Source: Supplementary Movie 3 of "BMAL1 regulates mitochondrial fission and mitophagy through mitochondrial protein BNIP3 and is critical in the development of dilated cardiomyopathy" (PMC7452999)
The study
The authors knock out the core circadian clock gene BMAL1 in H7 human embryonic stem cells, turn the cells into beating cardiomyocytes, and compare them with wild-type cardiomyocytes for structure, contraction, calcium handling and mitochondria.

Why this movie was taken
It is the wild-type (unedited) control, paired with a movie of BMAL1 knockout cells. Cultured cardiomyocytes, about day 35 of differentiation, were infected for 24 h with an adenovirus carrying Cox8a-RFP, a red fluorescent protein targeted to the mitochondrial matrix, and imaged live within the following 24 h. Red reports mitochondria; there is no other marker. Single panel, one field. Cardiomyocytes in these cultures can beat spontaneously. Frame interval, total duration and scale are not given, and no clock or scale bar is visible.

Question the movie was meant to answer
What do the shape, arrangement and behaviour of mitochondria look like in wild-type cardiomyocytes, as a reference for the knockout?

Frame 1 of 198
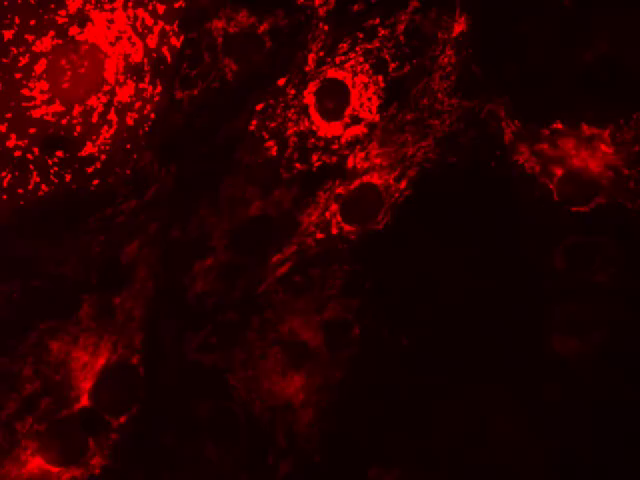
These are wild-type human cardiomyocytes, whose mitochondria make most of the ATP used by the myosin motors and calcium pumps that drive each beat. The Cox8a targeting sequence carries RFP through the mitochondrial import machinery, which needs a membrane potential, into the matrix. The label therefore maps mitochondrial shape and position but does not measure their current energy output. Mitochondria normally remodel by fission and fusion, move along microtubules and, as heart cells mature, line up between the myofibrils. In other tissues BMAL1 influences fission and mitophagy genes, so these cells set the baseline for the knockout.

Organization varies from cell to cell. One cell packs mitochondria into a dense collar around its unlabelled nucleus, with separate grains and short rods farther out; such perinuclear crowding is common in immature stem-cell-derived cardiomyocytes. Its neighbour sends mitochondria outward in parallel streaks, probably along myofibrils, which are not labelled. The brightest cell holds many short, separate mitochondria plus a haze over the nucleus, perhaps from heavy expression with incomplete import or from out-of-focus signal, so its fragmentation may not be typical. Uneven brightness probably reflects differing viral dose and focal depth. One frame cannot reveal whether the cells are beating.

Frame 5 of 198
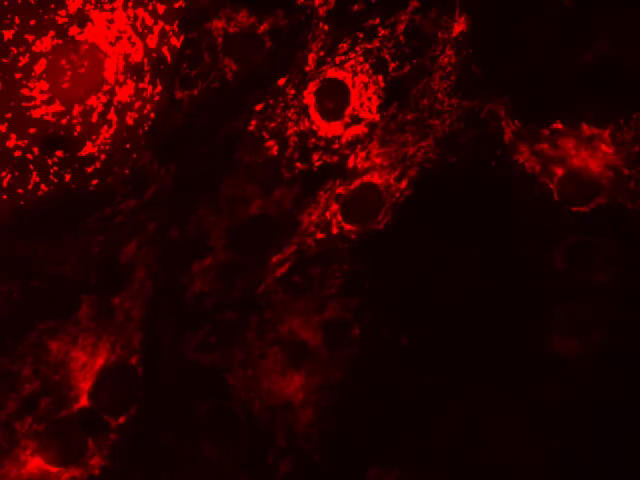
The cardiomyocytes are almost mechanically quiet across these five frames. In the weakly labelled cells, mitochondria beyond the parallel streaks appear to settle back by a very small distance, a few hundredths of a nuclear width, while the collar around the neighbouring nucleus holds still. A shift in some cells and not others is not stage drift, and it could be the last of a relaxation that began before the movie, but it is too small and blurred to be sure. The separate rods and the parallel streaks keep their shapes and spacing. No fission, fusion or directed transport can be made out. The slight dimming of the faintest cells is too small to read as a change in mitochondria.

Because the frame interval is unknown, the near-stillness has more than one explanation. If the frames are closely spaced, the cells may simply be resting between beats, and the interval would be too short for remodelling, which in other cells usually takes seconds to minutes. If they are widely spaced, the mitochondria are probably well anchored, perhaps wedged among myofibrils and tethered to the cytoskeleton and sarcoplasmic reticulum, as in more mature heart cells.

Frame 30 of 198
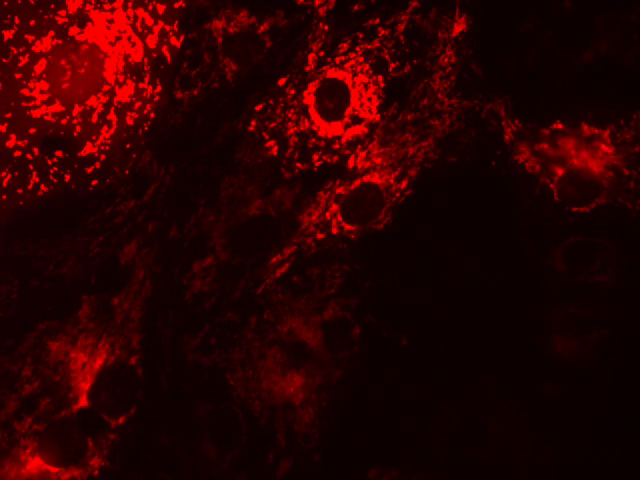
The cardiomyocytes keep their mitochondria in place for another 25 frames. The perinuclear collar, the separate grains around it and the neighbour's parallel streaks all match their earlier positions, and the nuclei they surround have not shifted. No contraction, fission, fusion or transport can be made out. This extends the case for anchored mitochondria, although closely spaced frames or a brief twitch that fully relaxed remain possible.

The faint cells below the brightest one now show fine, roughly parallel threads where there was mostly haze. Their sharpening without displacement is better explained by a small change in focus or video compression than by mitochondria elongating or RFP being newly imported. The threads do suggest that weakly labelled cells hold slender, aligned mitochondria, probably running along the cell's contractile or microtubule axis. That strengthens the earlier caution against taking the brightest cell's short fragments as the wild-type norm.

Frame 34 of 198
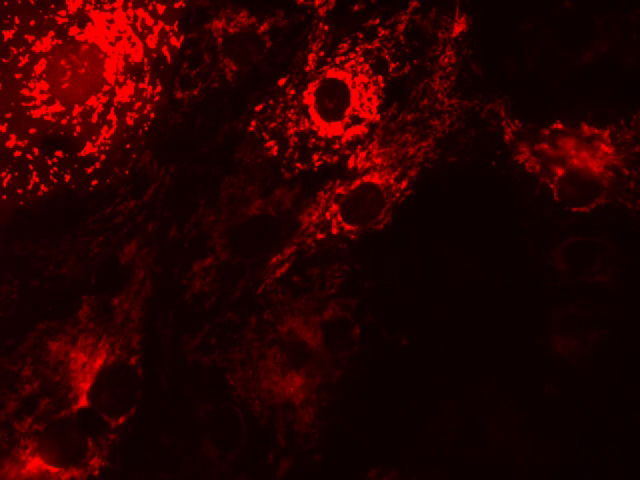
The cardiomyocytes did not visibly change over these four frames. In the cell with the perinuclear collar, the separate mitochondria beyond it keep the same outlines and gaps, and the neighbour's streaks stay aligned beside its nucleus. No beat, transport, fission or fusion can be made out, so this short stretch adds little to the case for anchoring while the frame interval remains unknown.

The stillness is best supported for the separate grains and rods, which can be followed one by one. Inside the collar the label is so bright and crowded that single mitochondria merge, so small fusions, divisions or exchanges of matrix there could go unseen. The slender threads in the faint cells below the brightest one persist in place, which supports reading them as real aligned mitochondria rather than a passing compression effect.

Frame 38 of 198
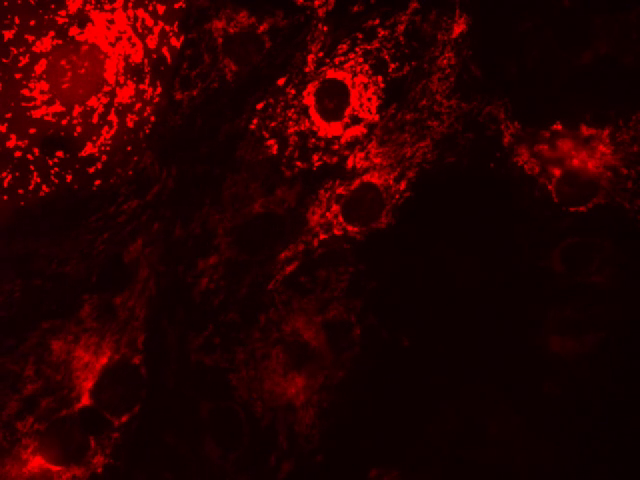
The cardiomyocytes show their first clear mechanical event, probably a contraction. In the cell next to the collared one, the far end of the streaked mitochondria is caught about halfway at frame 35, smeared by movement. By frame 38 it has shifted about a fifth of a nuclear width toward its nucleus, which barely moves. The weakly labelled cell alongside moves nearly as far in the same direction, cells farther out move less, and cells on the opposite side move a little the other way, toward the streaked cell. The collared and brightest cells stay almost still, so stage drift cannot explain this.

The stretch between the bundle's far end and the nucleus shortens by roughly a tenth, which fits shortening myofibrils carrying attached mitochondria better than motor-driven transport of individual mitochondria. The pull runs somewhat oblique to the streaks and converges from both sides, however, so neighbouring or unlabelled contractile cells probably share the work. Relaxation back to the starting position would confirm a beat; slow retraction would not reverse. The bundle's grains were already visible at rest, so they are not evidence of fission.

If this is a beat, the frames are probably closely spaced, so the earlier stillness mostly reflects rest and says less about anchoring than I suggested.

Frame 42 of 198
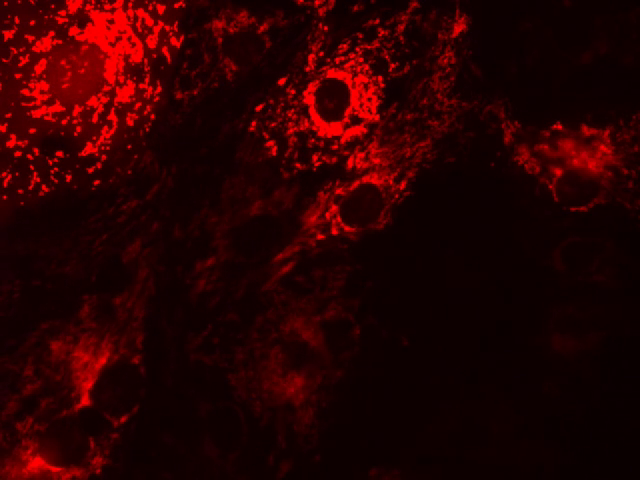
The streaked cardiomyocyte is now lengthening again, as expected if its myofibrils are relaxing after a beat. Its mitochondria stay drawn in until frame 41. By frame 42 the bundle has recovered rather more than half of its displacement, sliding away from the nucleus, while the nucleus shifts slightly the same way. The collared and brightest cells again stay nearly still. This reversal supports a beat over slow retraction or microtubule transport, though a contracting neighbour could still be pulling on this cell.

Weakly labelled cells farther out have recovered only about a fifth to a third of their movement. They also trailed the bundle during shortening, so they may be dragged along through soft, viscous contacts or contract slightly later.

In relaxing heart cells, calcium is pumped back into the sarcoplasmic reticulum, the cross-bridges detach, and elastic elements such as titin help restore length; none of these is labelled here. The grains now look like smooth streaks, as they did halfway through shortening, while the still cells keep crisp grains. Motion blur explains this without fusion.

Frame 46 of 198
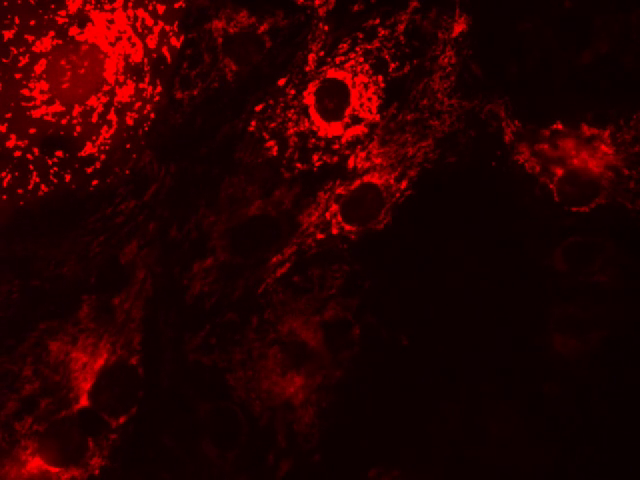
The streaked cardiomyocyte finishes lengthening, consistent with relaxation after a beat. Its mitochondria hold still through frame 45, then by frame 46 the far end of the bundle has slid back to its resting position and sharpened into rows of small grains. The mitochondria of the faint cell alongside return with it, so the two cells are probably mechanically coupled. Cells farther out are almost but not quite settled. The collared and brightest cells again stay put.

The long holds between jumps suggest that each recorded image is repeated for about four movie frames. Sampling is therefore too sparse to give relaxation speed, but the full return to the starting position still favors a beat.

The grains look the same as before the beat, so they were not made by shortening. The smooth streaks were blurred by movement during exposure, and the sharpened rows probably show short mitochondria aligned along myofibrils, not new fission.

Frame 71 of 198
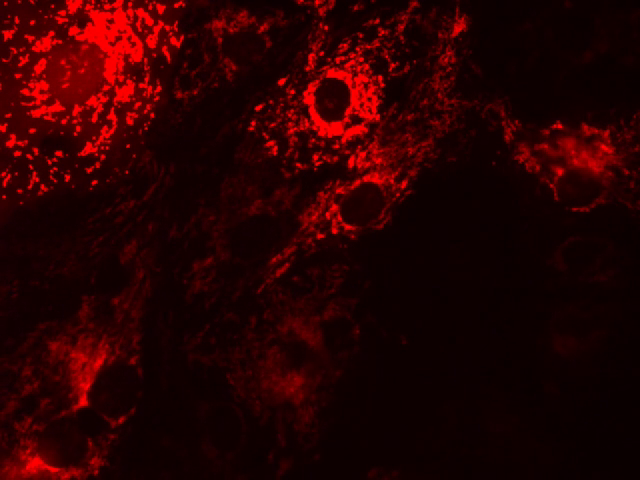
The streaked cardiomyocyte has settled into rest after its beat. Its mitochondrial bundle stays fully extended from frame 46 through frame 71, with no renewed pull toward the nucleus, and the faint cell alongside holds still too. That steady length fits relaxed myofibrils between beats and argues against slow retraction. The quiet phase so far outlasts the contraction and relaxation together, as expected of a spontaneously beating cell, but with only one cycle seen and no time scale, neither rate nor rhythm can be judged.

The rows of small grains persist in the resting bundle, supporting short mitochondria aligned along the cell's axis. In the collared and brightest cells, separate mitochondria keep their shapes and spacing, with no clear fission, fusion or transport.

Threads in the faint cells below the brightest one sharpen again without moving. Because this recurs during stillness, it is probably settling focus or compression, not mitochondrial elongation.

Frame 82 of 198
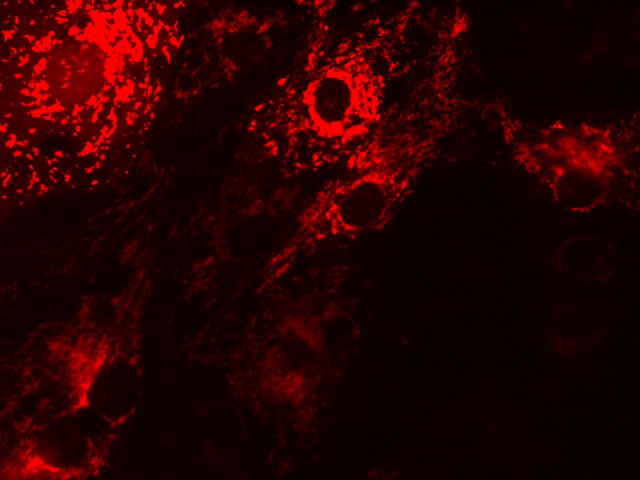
The streaked cardiomyocyte is still at rest, probably in the relaxed phase between beats, when calcium stays low and few myosin heads pull on actin. Its mitochondrial bundle keeps its length and its rows of grains through frame 82, and the faint cell alongside does not shift. This rest has now lasted about 36 frames, similar to the quiet stretch of about 30 frames before the beat. Any next beat therefore begins roughly 45 frames or more after the first one started, but without a frame interval this gap cannot be turned into a rate.

Separate mitochondria in the collared and brightest cells also keep their outlines and gaps, with no clear fission, fusion or transport. The streaked bundle's unchanged layout after a full shortening and lengthening suggests that its mitochondria are held in register with the contractile machinery, although the tethers themselves are unlabelled.

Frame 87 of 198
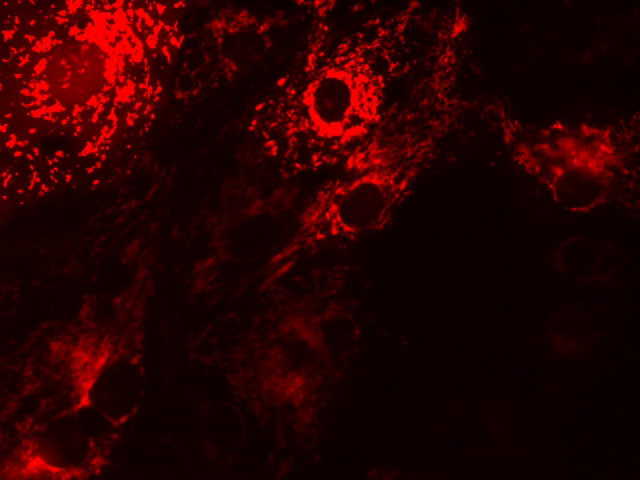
The streaked cardiomyocyte beats a second time. At frame 83 its mitochondria are already fully drawn in toward the nucleus, frame 86 shows them in the same place, and by frame 87 they have slid about four-fifths of the way back. The weakly labelled cell beside it moves nearly as far, cells farther out shift less, and cells on the opposite side move slightly toward it, while the collared and brightest cells hold nearly still. This repeat makes spontaneous contraction much more likely than retraction or mitochondrial transport, and suggests a mechanically linked group, though not which cell drives it. The distant cells again lag, with only about half of their return completed.

Both the full draw-in and the first release come about 45 frames after those of the first beat, but one interval cannot establish regularity. No partly shortened image precedes this peak, so the recording missed the upstroke, and true peak and speed are probably missed too.

Grains remain visible while the bundle is short, then smooth into streaks during lengthening, as in the first beat. That recurrence favors motion blur over fusion, with mitochondria carried passively by the myofibrils.

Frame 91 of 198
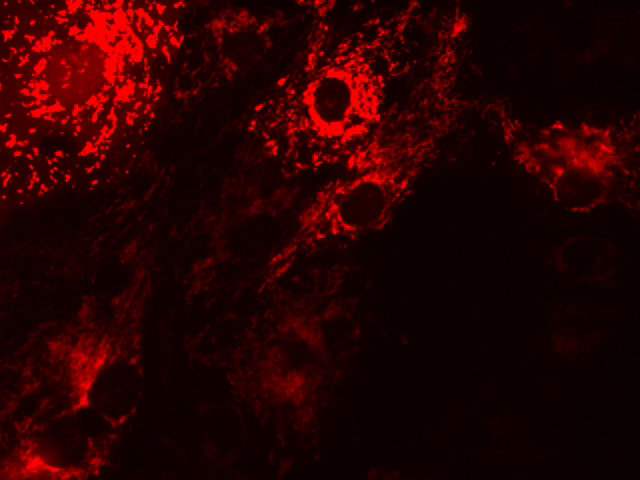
The streaked cardiomyocyte completes the lengthening phase of its second beat. Its mitochondria hold through frame 90, then by frame 91 the bundle's far end has slid slightly farther from the nucleus and its smooth streaks have resolved into rows of grains. Faint cells beside it and farther out make a similar small outward shift, consistent with mechanical linkage.

Those faint cells sharpen along with the streaked one, while the nearly motionless grains of the collared and brightest cells were crisp throughout. Blur confined to moving cells fits motion during exposure better than a focus change, and leaves no reason to invoke fusion followed by fission.

The full draw-in, first release and final release all come about 45 frames after their counterparts in the first beat, suggesting a reproducible contraction cycle, though two beats cannot establish rhythm. At the first release the bundle was clearly nearer rest than at the matching point of the first beat, so this is a second beat and not the same footage shown again. The mitochondria return to their former layout, consistent with elastic recoil after the cross-bridges detach.

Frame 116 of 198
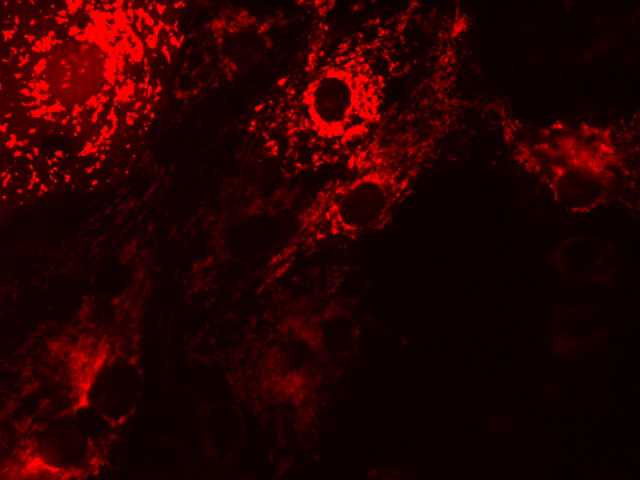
The streaked cardiomyocyte rests after its second beat, probably with low calcium and few cross-bridges attached. From frame 91 through 116 its mitochondrial bundle keeps its extended length and rows of grains, and the faint cells that moved with it hold still too. The same resting layout after two beats suggests elastic recovery, with no net displacement of mitochondria.

Stem-cell-derived cardiomyocytes elsewhere often beat roughly once every one to two seconds. If that applies here, each cycle of about 45 frames, and so the whole movie, lasts only seconds. The lack of clear fission, fusion or transport would then say little about normal mitochondrial turnover.

The collared and brightest cells also stay unchanged, as they did during both beats. My first note called every cell a cardiomyocyte, but without a cardiac marker these two could be quiescent, strongly adherent or non-cardiac, so their mitochondrial patterns are weaker references for beating cells.

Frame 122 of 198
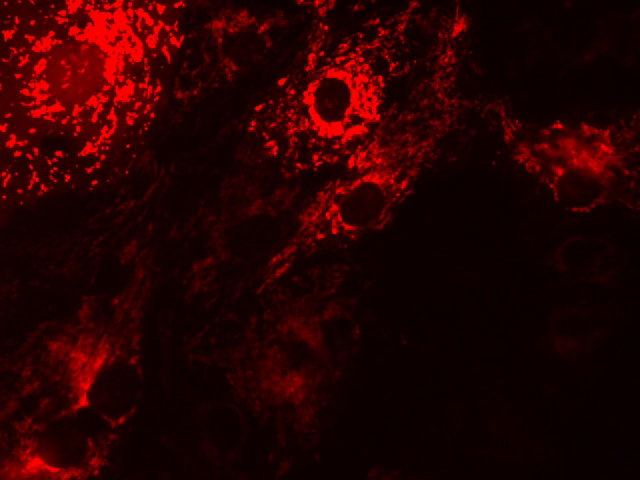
The streaked cardiomyocyte remains at rest through frame 122, with its mitochondrial bundle at full length beside its nucleus. The faint cells that moved with it also hold still. Relaxed cells still spend ATP on ion pumps and basal myosin activity, but the matrix label cannot show whether mitochondrial output changes between beats. This rest has lasted about 31 frames since the second beat ended, which is still shorter than the gap before that beat. The lack of a third contraction therefore neither supports nor weakens the roughly 45-frame cycle; a pull near frame 128 would support it.

Separate mitochondria in the brightest and collared cells keep their outlines and gaps, with no clear fission, fusion or transport. If images are repeated about every four frames, this stretch holds only one or two new ones, so it adds little about mitochondrial dynamics. The aligned threads below the brightest cell vary faintly in contrast without moving, so they give no evidence of remodelling.

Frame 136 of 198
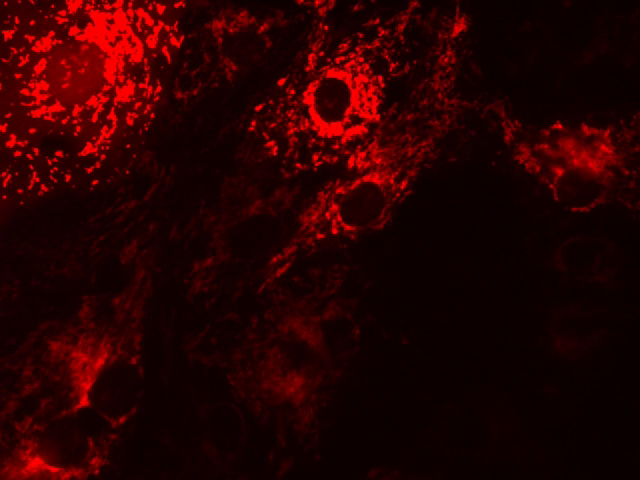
The streaked cardiomyocyte beats a third time, and the pull near frame 128 that I predicted arrives. By frame 124 its bundle is already a little under halfway shortened and smoothed into streaks. By 128 it is fully drawn in toward the nucleus, by 132 it is about half released, and by 136 it is back at full length with its rows of grains. The faint cell alongside moves most of that distance with it and more distant cells move less, while the collared and brightest cells stay nearly put.

The grains are visible when the cell is shortest and blur during both shortening and lengthening, so motion during exposure explains the smoothing better than fusion and fission. The distant cells once more trail the bundle: they have covered only about a quarter of their path when it is partly shortened, and still hold about three-quarters when it is half released. That order fits passive dragging or a slightly later contraction, with the main pull nearer the streaked cell.

Three beats about 45 frames apart fit a regular spontaneous pacemaker, in which membrane currents and calcium cycling set the pace. The beats were caught at different degrees of shortening, and the label fades slowly and steadily, so they are separate events and not looped footage.

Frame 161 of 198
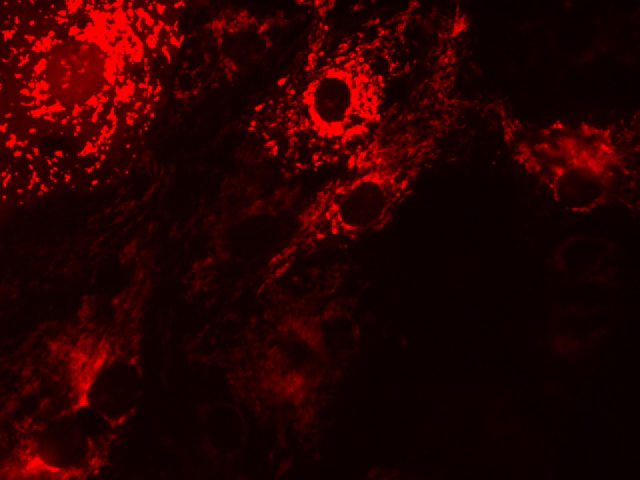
The streaked cardiomyocyte is resting again after its third contraction, probably with calcium pumped back into its stores and few cross-bridges attached. Its mitochondrial bundle keeps its full length and rows of grains from frame 136 through 161, and the faint cells that moved with it also hold still. Small changes in the sharpness of their threads come without displacement, so they do not indicate another beat or remodelling.

Returning to this same layout after each contraction suggests that the mitochondria are carried reversibly by the contractile machinery. If the roughly 45-frame cycle continues, the next pull should come around frames 169 to 173, so its absence so far is expected.

Separate mitochondria in the collared and brightest cells keep their outlines and gaps, with no clear fission, fusion or transport.

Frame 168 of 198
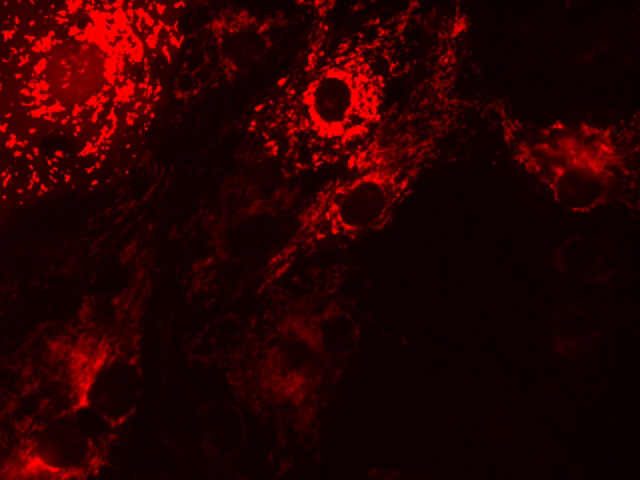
The streaked cardiomyocyte is still resting, probably with most cross-bridges detached and its membrane potential not yet back at the threshold for another beat. Through frame 168 its mitochondrial bundle keeps its full length and its rows of grains beside the nucleus, and the faint cells that moved with it hold still. Counting 45 frames from the partial shortening near frame 124 puts the next pull at about frame 169, so the absence of movement so far fits the cycle without testing it.

The brightest and collared cells keep their separate mitochondria in place, with no clear fission, fusion or transport. The aligned threads below the brightest cell change only slightly in contrast and do not shift, so they show neither contraction nor remodelling. With repeated images, this stretch probably holds only about two new ones, which adds little about slower mitochondrial dynamics.

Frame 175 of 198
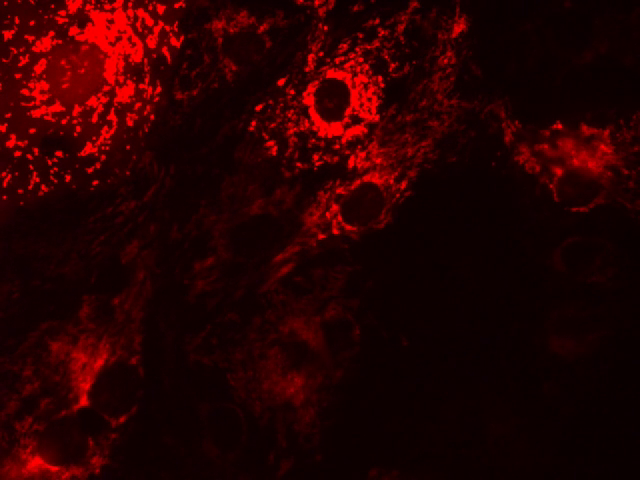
The streaked cardiomyocyte appears to begin a fourth contraction at frame 169, where the cycle of about 45 frames placed it. In one step the far end of its mitochondrial bundle covers about a third of its usual path toward the nucleus and its grains smear into streaks, while the nucleus barely moves. The weakly labelled cell alongside shifts and softens with it, and the distant cells have moved proportionally less, as at the start of the third beat. The grains of the collared and brightest cells stay crisp, so motion during exposure again explains the smearing better than defocus or fusion. Calcium is probably rising and cross-bridges engaging, although neither is labelled.

The bundle then shows no further change through frame 175 and has not reached the full draw-in, whose counterpart would be about frame 173. Held force is unlikely, since the blur implies a cell caught moving. Images usually change every three or four frames, so this one was probably held in place of the next, and the peak may have gone unrecorded. The full release is still needed to confirm this beat.

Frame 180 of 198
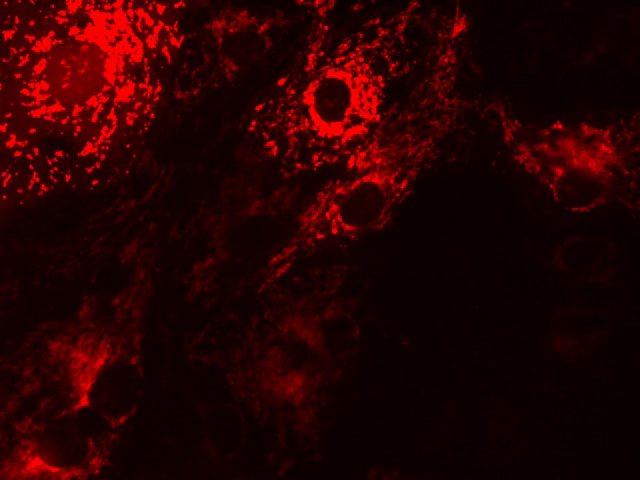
The streaked cardiomyocyte completes relaxation from its fourth contraction. At frame 176 a new smeared image replaces the held one, with the bundle still partly shortened but the weakly labelled cells farther out now displaced much more than at frame 169, and the nucleus shifted slightly away from the pull. That is the pattern seen while earlier beats were releasing, because the distant cells lag, so the cell passed its peak unseen between the two images. By frame 180 the bundle's far end has slid back to rest and the streaks have resolved into rows of grains. The faint cells sharpen too, while the collared and brightest cells do not move. This return fits myofibrils recoiling as cross-bridges detach, with the mitochondria carried along rather than dividing.

The return comes about 44 frames after the last one, supporting a regular cycle. The full draw-in of the first three beats was not recorded here, but the missing image explains that without a weaker beat, although strength cannot be measured. The smear lasted about 11 frames because two different moments, one in shortening and one in lengthening, were caught at similar bundle positions.

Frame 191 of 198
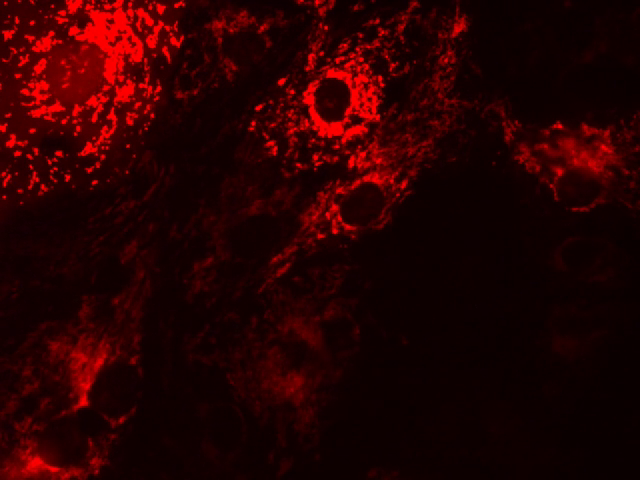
The streaked cardiomyocyte is back at rest, probably with calcium returned to its stores and few cross-bridges attached. Its mitochondrial bundle keeps its full length and rows of grains through frame 191, and the faint cells that moved with it hold still. No delayed full draw-in follows, so frame 180 was the end of the fourth contraction rather than a pause within it. Its peak probably fell between recorded images, so its strength cannot be compared with the others. On the cycle of about 45 frames, the next pull would fall near frame 214, after the movie ends.

Separate mitochondria in the collared and brightest cells keep their outlines and gaps, with no clear fission, fusion or transport. The faint aligned threads vary slightly in contrast without shifting, so they show no remodelling. After four apparent beats, the bundle's unchanged layout still fits mitochondria carried reversibly by the contractile machinery.

